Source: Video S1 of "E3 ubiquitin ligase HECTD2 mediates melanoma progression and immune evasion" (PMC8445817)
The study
The authors ask what HECTD2 does in human and mouse melanoma, using tumour expression data, cultured cell lines with altered HECTD2, and tumours in mice.

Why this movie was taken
It is the live imaging that goes with the growth and cell-size measurements in the human melanoma line IGR-1, which normally has very low HECTD2. Top row ("IGR1"): parental cells. Bottom row ("IGR1 HECTD2"): IGR-1 cells stably overexpressing HECTD2 after retroviral transduction. Each row has three panels, probably separate fields of view. The greyscale images appear to be label-free quantitative phase images from a Livecyte microscope, where brighter means thicker or denser material (dry mass); this is inferred from the paper's Livecyte analysis, and no fluorescent marker is stated. The printed clock runs from 00:00:00:00 to 04:00:00:00, read as days:hours:minutes:seconds, so 4 days, with about 20 min between distinct frames (calculated). Scale bar 200 µm.

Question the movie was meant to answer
Does overexpressing HECTD2 change how IGR-1 cells grow in culture, or their size and shape, compared with parental cells?

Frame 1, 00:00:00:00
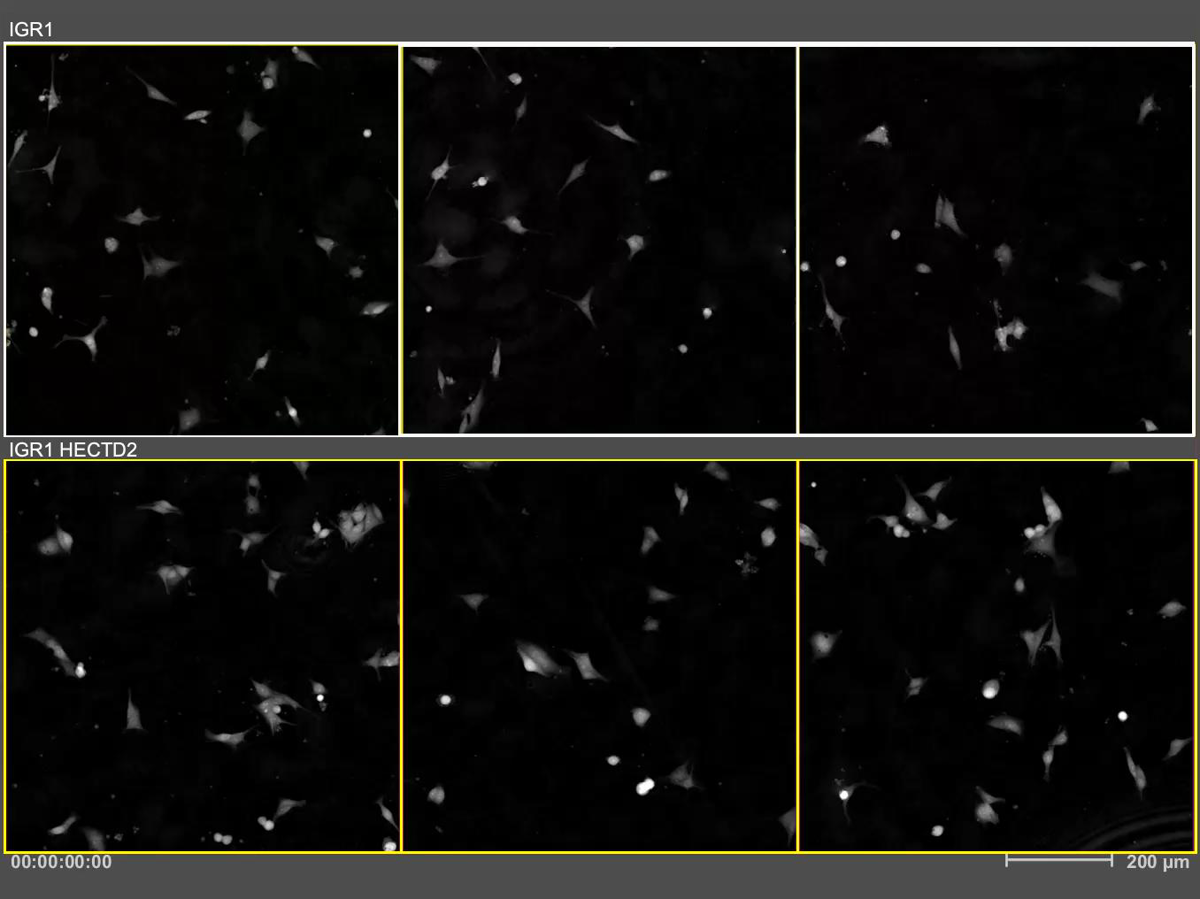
These are IGR-1 human melanoma cells, which grow attached to the dish: each cell spreads through actin-based protrusions and adhesions, gains mass through interphase, rounds up to divide, then respreads as two daughters. The lower cultures overexpress HECTD2, a HECT-type E3 ligase that takes ubiquitin from an E2 onto its own catalytic cysteine and passes it to substrate proteins, changing their stability or function. Parental cells have very little of it, so the comparison asks whether added HECTD2 alters proliferation, size or shape.

Both cultures are now sparse, with most cells isolated and ample free substrate, so crowding should barely limit growth yet. Many cells have already spread into spindle, triangular or multipolar forms with thin processes, and both lines show this range. Compact, bright cells have their mass gathered into a thicker body; they could be mitotic, not yet spread or dying, and one frame cannot separate these. Touching round pairs among the HECTD2 cells may be new daughters, while granular clusters in both lines are probably remnants of dead cells. The HECTD2 fields seem to start with somewhat more cells, and perhaps slightly bulkier ones, so growth must be judged relative to each culture's own start.

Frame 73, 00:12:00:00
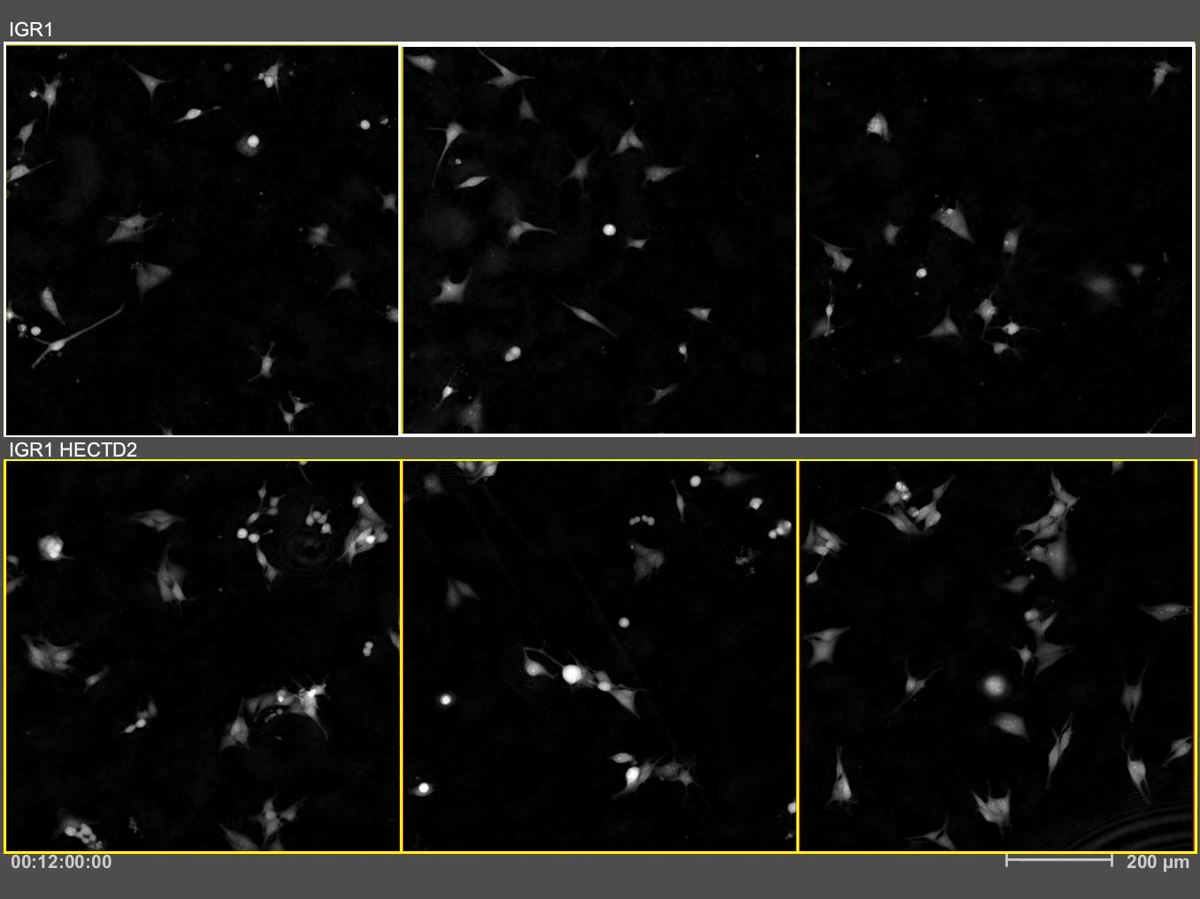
Both cultures are dividing and migrating on open substrate, and a small HECTD2 lead is already opening: HECTD2 numbers rise by roughly a quarter in 12 h, in all three fields, while parental numbers barely change. So few divisions cannot yet separate faster cycling from better survival or attachment. One parental spindle cell rounds into a touching pair at about 8 h, and by 12 h two small cells have respread there, the expected sequence as adhesions loosen for mitosis and re-form afterward. HECTD2 cells also round and pair repeatedly, often inside groups. Two neighbours drew together with a third into a chain, where one is now a large, dense sphere, probably entering mitosis. Grouping could reflect migration, daughters staying together or the denser start rather than HECTD2 itself.

Pairing does not always end in two cells. One parental sphere pinches into two lobes at about 6 h yet is a single broad cell by 8 h, as if its cytokinesis failed. Nor is every round cell cycling: several cells in both lines have stayed compact for 12 h, far longer than a normal mitosis, so they are probably arrested, poorly attached or dead. The parental granular cluster has separated into spread cells, so it was not simply dead remnants as I suggested; the unchanged HECTD2 one still fits debris.

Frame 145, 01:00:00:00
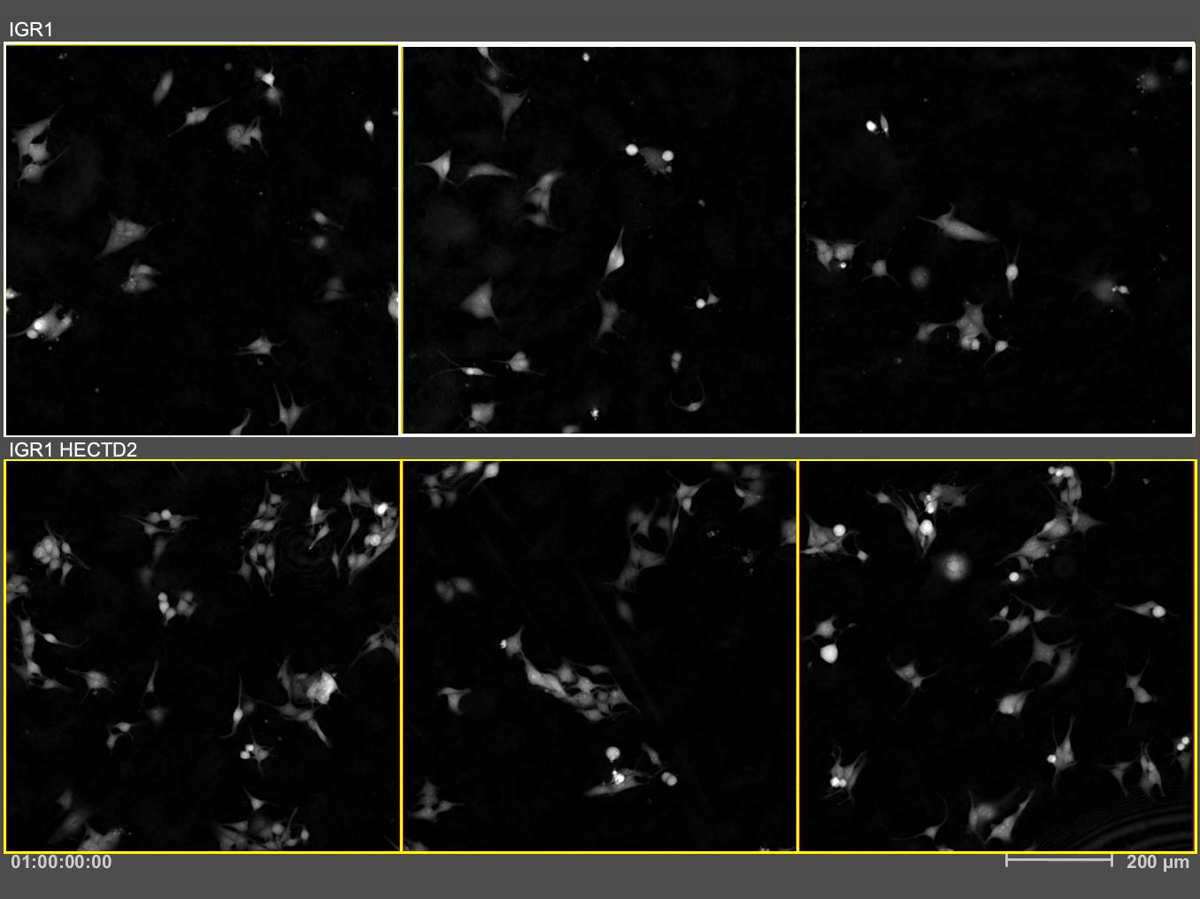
The HECTD2 culture is now adding attached cells faster than it loses them, to about 1.8 times its start, while parental numbers are up by only about a fifth. Parental cells are not idle: their summed dry-mass signal has grown by about half, so many are enlarging before they divide. That fits delayed division better than failed growth, although cell loss may add to it. Parental cells can also complete division: one round cell was a pair by 14 h and its daughters have since respread.

The large sphere in the HECTD2 chain was mitotic, but not ordinary. At about 12.8 h it cleaved into at least three lobes, and several cells lay in its place by 14.7 h, suggesting multipolar division of a polyploid cell; the chain is now an island of tightly packed spread cells.

Pairing alone does not prove proliferation. One long-compact HECTD2 cell tightened at about 13-14 h, drifted onto open substrate, broke into lobes at about 14.5 h and became a doublet. The doublet then merged by about 19 h into one broad, domed cell as massive as the original sphere, so its cytokinesis probably failed. Another long-compact HECTD2 cell rounded at 16 h and split unequally at 17 h into two cells that spread, so slow attachment need not mean arrest or death. No consistent size difference between the lines is evident.

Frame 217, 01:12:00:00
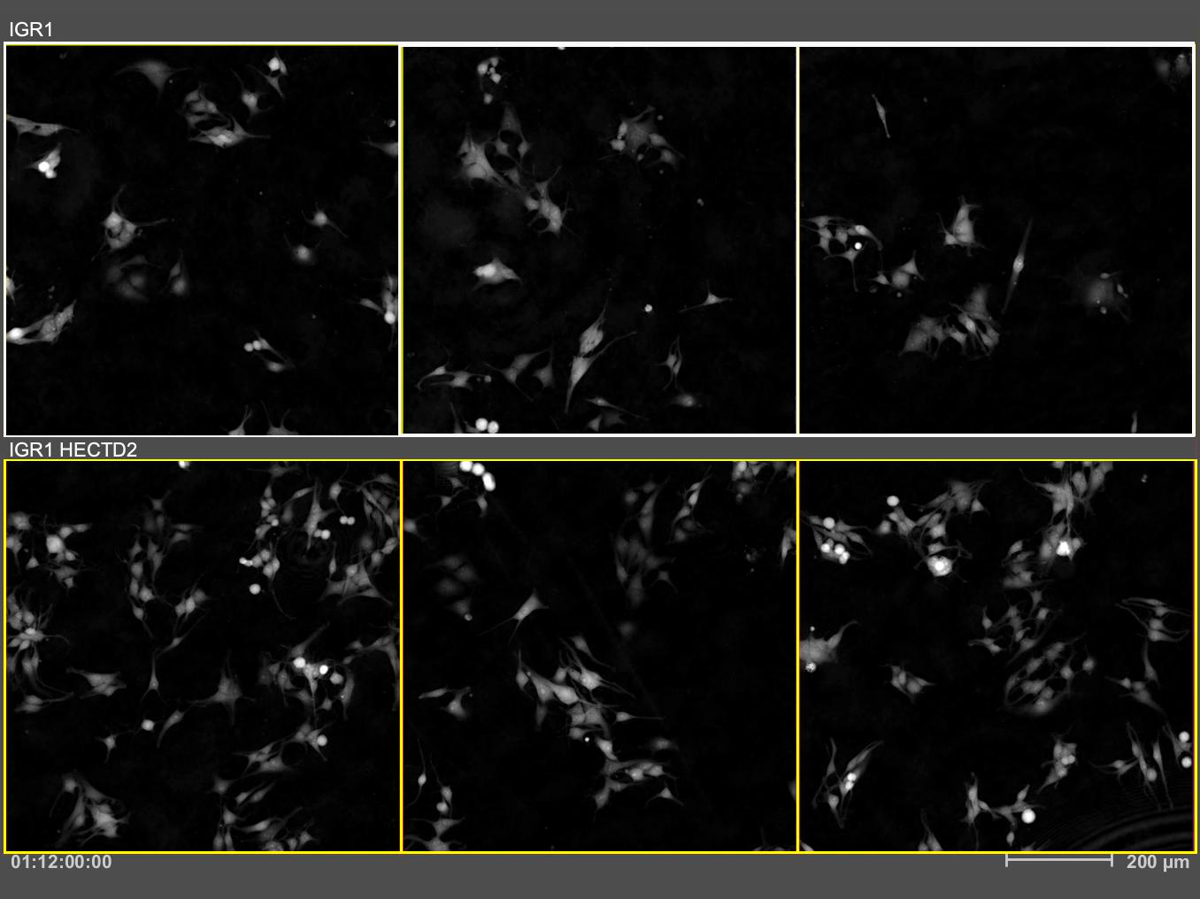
Both lines are now proliferating, and the parental culture is no longer nearly static as it seemed at 24 h: it has gained about a quarter to a third in 12 h. One parental spindle cell rounds, forms a pair by 28 h and respreads as two elongated daughters by 30 h; another parental sphere gives rise to spread cells between 28 and 36 h. Parental cells can therefore complete mitosis and rebuild adhesions within a few hours.

HECTD2 cells still occupy more substrate, and a burst of small round doublets appears in one of their groups at 34–36 h. Two neighbouring spheres also become a short row of about four, fitting near-simultaneous divisions, perhaps because siblings share cycle timing. More cells passing through mitosis is expected from a larger population, so this does not prove a faster cycle.

The merged HECTD2 cell keeps gaining mass and draws in at about 33–36 h to a dense giant with several processes. It is therefore alive and attached, and failed cytokinesis probably made it polyploid. The tight HECTD2 island loosens as its cells elongate and move apart, so overexpression does not lock them into compact colonies. Newly divided cells are small in both lines, and no clear line-specific size difference emerges.

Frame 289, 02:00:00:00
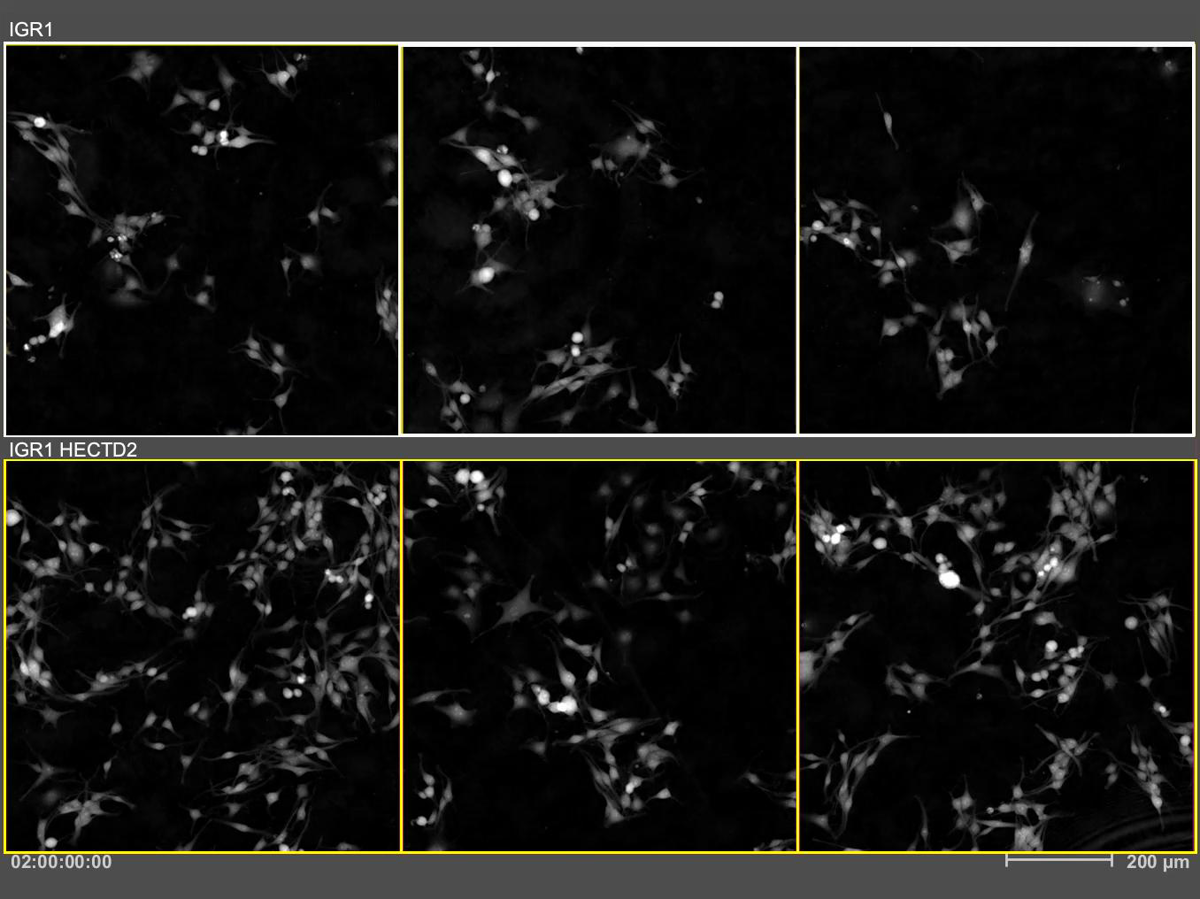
Proliferation continues in both lines, and the HECTD2 population is now clearly denser, with one field becoming a nearly connected network of thin-processed cells. Relative to their own starts, parental cells have about doubled and HECTD2 cells have risen about 3.5-fold, so the denser start alone does not explain the lead. Division followed by respreading supplies this growth: a lone HECTD2 sphere at 38 h splits by 38.7 h and its daughters are elongated by 40 h, while a neighbouring spindle rounds and splits at 40 h. Parental cells do the same, as a row of round cells at 44 h divides and has flattened into its spindle group by 46 h.

Neither line cycles uniformly. An isolated parental spindle cell stays undivided for 12 h, while one HECTD2 cell widens into a large star without dividing, so it is probably still in interphase or arrested. Part of the HECTD2 row stays round for many hours, making delayed mitosis or poor attachment likelier there than prompt division. A large HECTD2 cell rounds by about 45 h, throws out lobes and is an unequal pair at 47 h, but its parts are still joined at 48 h, so cytokinesis may not complete. Many HECTD2 cells in the densest field look small and narrow, but crowding and recent division could explain this.

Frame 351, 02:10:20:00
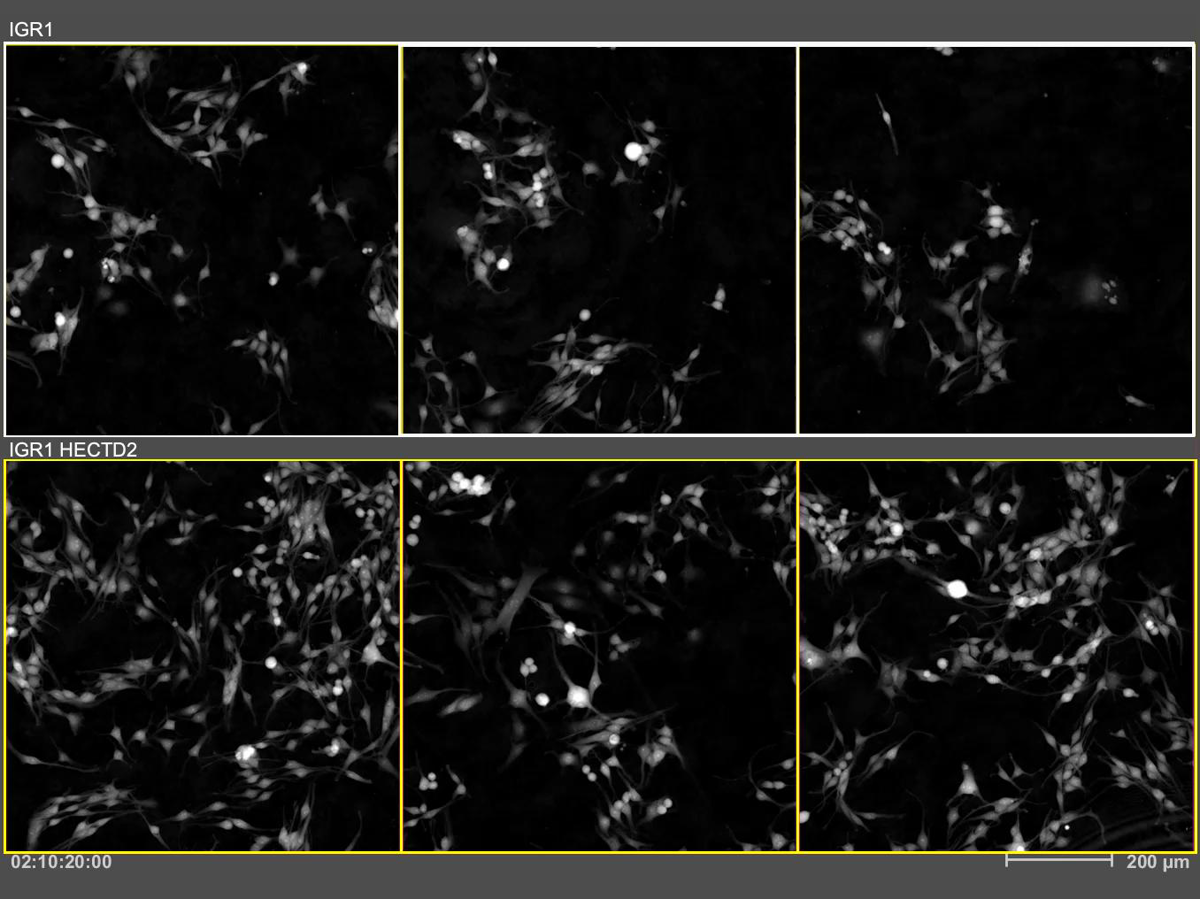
Both cultures keep expanding by dividing and respreading, with HECTD2 cells joining into networks and lining up in streams, while parental cells remain in islands on open substrate. Over these 10 h parental numbers rise by about a third and HECTD2 numbers by about a fifth to a quarter, so the HECTD2 lead is no longer widening. A cluster of round HECTD2 cells flattens by about 51 h, and round parental cells do the same within their groups.

The long-round HECTD2 cells in the row were delayed rather than permanently arrested: one splits at about 51.7 h and another at 53 h, but their products stay round in a clump, so attachment is poor there. The joined HECTD2 pair merges by about 50 h into one dense cell, another probable cytokinesis failure. This giant and the earlier one keep processes and do not divide, fitting attached polyploid cells better than mitotic arrest.

Parental cells also become giants. One broad cell rounds by 55 h and cleaves at about 56.3 h into two bulky lobes; another becomes a large, dense sphere by 58 h, probably entering mitosis, its mass piling up rather than suddenly increasing. One isolated parental spindle remains undivided, while another turns granular and is probably dying. Unusually large cells occur in both lines, so they do not mark a HECTD2 size effect.

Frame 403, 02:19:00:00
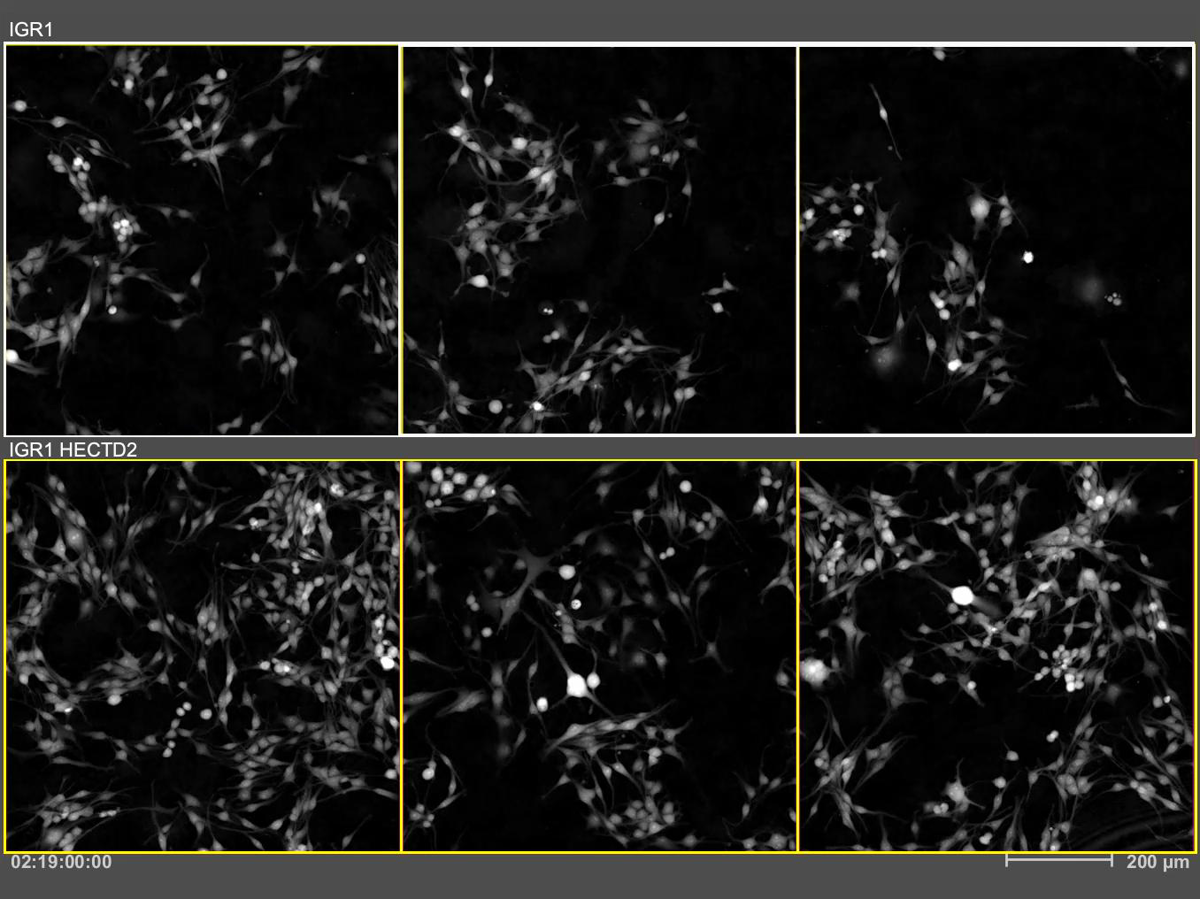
Both lines keep adding cells through mitosis and respreading; HECTD2 networks thicken and parental islands grow, but both still leave wide gaps, with about 40% of the HECTD2 fields covered and about 20% of the parental ones. That difference in crowding partly reflects the HECTD2 culture's denser start.

The large parental sphere was mitotic, as suspected: it cleaves at about 60 h, by 61 h it is a cluster of three or four round cells, and these spread into a patch by 67 h. More than two products suggests a multipolar division of a polyploid cell, although neighbours may have joined. The other parental giant fails: its two lobes respread as separate-looking bodies until 61 h, then merge into one bulky cell by 62 h. In other cultured cells, daughters can likewise re-fuse hours after cleavage and leave a multinucleate cell (PMC4891019). The granular parental spindle condenses into a small, dense ball that never respreads, supporting death.

One HECTD2 cluster, round at 64 h, has largely flattened by 67 h, while another gains round cells and stays compact. The clump of round HECTD2 products is now loosening. The two giant dense HECTD2 cells persist undivided and keep processes, as expected of attached, non-dividing giants.

